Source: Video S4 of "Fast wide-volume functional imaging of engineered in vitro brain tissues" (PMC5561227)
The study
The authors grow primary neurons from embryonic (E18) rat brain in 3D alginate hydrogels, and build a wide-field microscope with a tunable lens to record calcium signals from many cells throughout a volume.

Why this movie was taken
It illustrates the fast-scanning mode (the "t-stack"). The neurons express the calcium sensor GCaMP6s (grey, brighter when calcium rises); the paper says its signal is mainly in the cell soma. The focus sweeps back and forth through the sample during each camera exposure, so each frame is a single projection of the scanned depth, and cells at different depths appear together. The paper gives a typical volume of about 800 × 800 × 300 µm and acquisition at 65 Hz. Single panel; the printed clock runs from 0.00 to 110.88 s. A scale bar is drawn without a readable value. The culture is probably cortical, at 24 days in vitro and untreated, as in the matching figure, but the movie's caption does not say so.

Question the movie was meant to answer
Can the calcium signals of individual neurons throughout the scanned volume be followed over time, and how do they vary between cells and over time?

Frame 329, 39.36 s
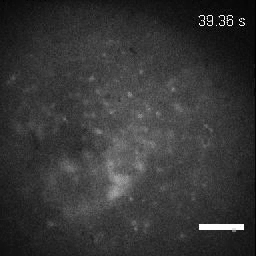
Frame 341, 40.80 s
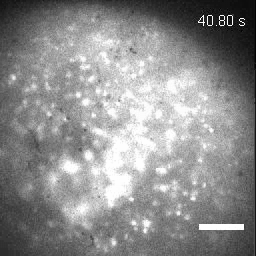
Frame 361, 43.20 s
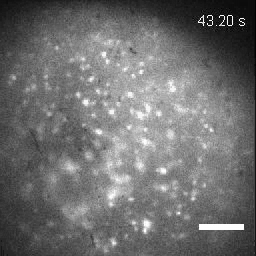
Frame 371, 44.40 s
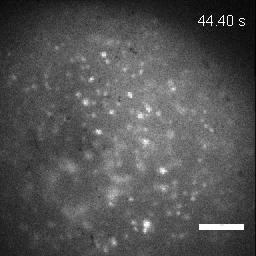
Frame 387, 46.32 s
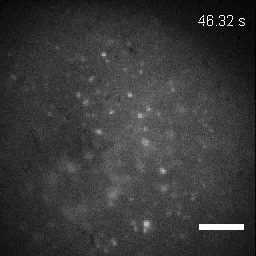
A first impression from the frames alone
A spatially clustered reserve of cells that is bright only in the largest burst. At 40.80-44.40 s many small somata in the lower right and a very bright group near the bottom stand out, some of them outshining the usual early recruits as these fade. In ordinary bursts (9.84, 20.16, 28.32, 103.92 s) the same area shows only a few dim spots. These cells contain enough sensor to be very bright, so low expression does not explain their usual dimness. Inference: they have high threshold, weak input or strong inhibition and form a territory gated off from ordinary bursts. One soma there joins a few late small events (87.4, 90.3, 108.2 s), so the gate may be leaky afterwards.

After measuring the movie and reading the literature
Some neurons light up mainly in one giant burst
In one recording of a 3D culture of rat neurons, 27 of 109 cells that were bright in the single giant burst gave little local response in the ordinary bursts before it; they were commoner in the lower part of the view but mixed among cells that did respond.

Three needed tests cannot be run: blocking inhibition, staining cell types, and following the same cells through a second giant burst. A fourth went against the finding: the regional difference disappears once the activity of the surrounding haze is taken into account (p = 0.48).

The culture shows ordinary network bursts every few seconds and one giant burst at about 39-48 s. The first reader saw somata in the lower right and at the bottom that shine in the giant burst but hardly otherwise, and proposed a gated territory. The cells are real; the territory is overstated.

I measured each soma against its local surround, with the giant response taken on the unsaturated decay. Of 109 bright cells, 36 were low in two ordinary bursts; 27 of these, against 2 of 73 others, were low again in two held-out bursts. They also stayed weak after the giant burst. Their giant responses matched the others', so noise and low sensor content do not explain it. They are weak, not strictly silent: their held-out mean is 1.73±0.42 grey levels, against 10.63.

Low cells are enriched in the named region (15 of 27 v 12 of 82; rise window 11 of 27 v 13 of 103). But the region was chosen by eye; the corrected test is borderline (p = 0.075); strict-silence counts give p = 0.045-0.12; and spatial autocorrelation is weak in one window and absent in another. Low cells lie elsewhere, and responsive cells lie inside. The soma said to leak afterwards was already active.

The best explanation is graded recruitment. In ordinary bursts the haze is weaker in this region too (0.206 v 0.340), as if less drive arrives there; that is inference, because haze also contains blurred light from other depths. The sensor's steep response exaggerates differences, and GCaMP6 often misses one or two spikes. Inhibition, cell type and depth remain untested; the z-stack movie is not demonstrably this field.

Movie S2 is similar: 75% of 324 spots lack detectable small-burst responses, though near the noise floor, and one flank is largely missing from the second large burst.

The paper already describes large and small peaks, heterogeneous cells, region-specific events, and clusters that are localised yet intermixed. It does not sort cells by burst size. I found no paper doing so in my limited searches; uneven excitability shaping burst recruitment is known. A useful next step is to ask whether the same cells stay weak between the several giant bursts of the Fig. 2e recording.

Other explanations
1. Noise or compression hides fully scaled responses (about 5%). Against: 27 of 36 selected cells stay low in held-out bursts v 2 of 73 others. For: a residual 3-5% response remains, so strict silence is not shown.
2. Sensor nonlinearity alone (about 10%). For: a steep sensor magnifies modest calcium differences. Against: cells with similar G would still need different ordinary-burst calcium.
3. Inhibitory gating of a territory (about 5%). For: inhibitory synapses exist in these cultures (Fig. 1d). Against: intermixing; regional effect vanishes after neuropil regression. No drug test exists.
4. Cell type, interneurons or glia (about 10%, could combine with the best explanation). For: EF1a promoter, not neuron-specific. Giant-burst onset in the region is within one 0.24 s clock step of the rest, against slow glia but not decisive. No stain.
5. Optics or display. Clipping makes the false dip and double peak in the brightest cells. Decay time explains little (2.24 v 1.98 s), but rise G narrows the contrast (0.123 v 0.224). Depth and overlapping neuropil cannot be excluded.

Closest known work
- PMC5561227 (source, opened): nearest. Same culture type and this movie; spatially localised but intermixed clusters with different event rates, and super-burst peaks. What is left as new: sorting cells by their ordinary-to-giant response ratio in S4.
- PMC6554329 (opened, passages): structure and excitability govern burst initiation and recruitment in 2D cortical cultures. Differs: bursts typically recruited the whole network.
- PMC5802926 (opened, passages): superbursts with spatial motifs in hippocampal cultures. Differs: electrodes; no per-cell recruitment by burst size in the passages read.
- PMC7573570 (opened, passages): long multi-peak bursts in 3D cultures. Differs: population signal.
- PMC8060029 (opened, passages): GCaMP6 misses most 1-2 spike events in population imaging; a caution.
- PMC4877528 (opened, passages): review of large network events in developing cortex; no matching statement in the passages read.
- PMC3795681, PMC6742722 (search openings only, not opened): network bursts under GABA-A block; receptor roles.

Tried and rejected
- Strict territory: Moran's I, scan test, strict-silence counts weak, borderline or mixed; regional effect gone after neuropil regression.
- Noise-only: rejected by held-out bursts.
- Slow decay inflating G: tau differs little, but rise G shrinks the contrast.
- Late recruitment: less than one clock step, not resolvable.
- Two-stage response of the brightest bottom cells: clipping.
- S3 as a depth map: no registration over 90-degree turns, flips, +-15 degrees, 0.9-1.1 scale.
- Post-giant 'leak': soma active beforehand.
- Not possible here: GABA-A block, cell-type stains, depth, a second giant burst of this field.

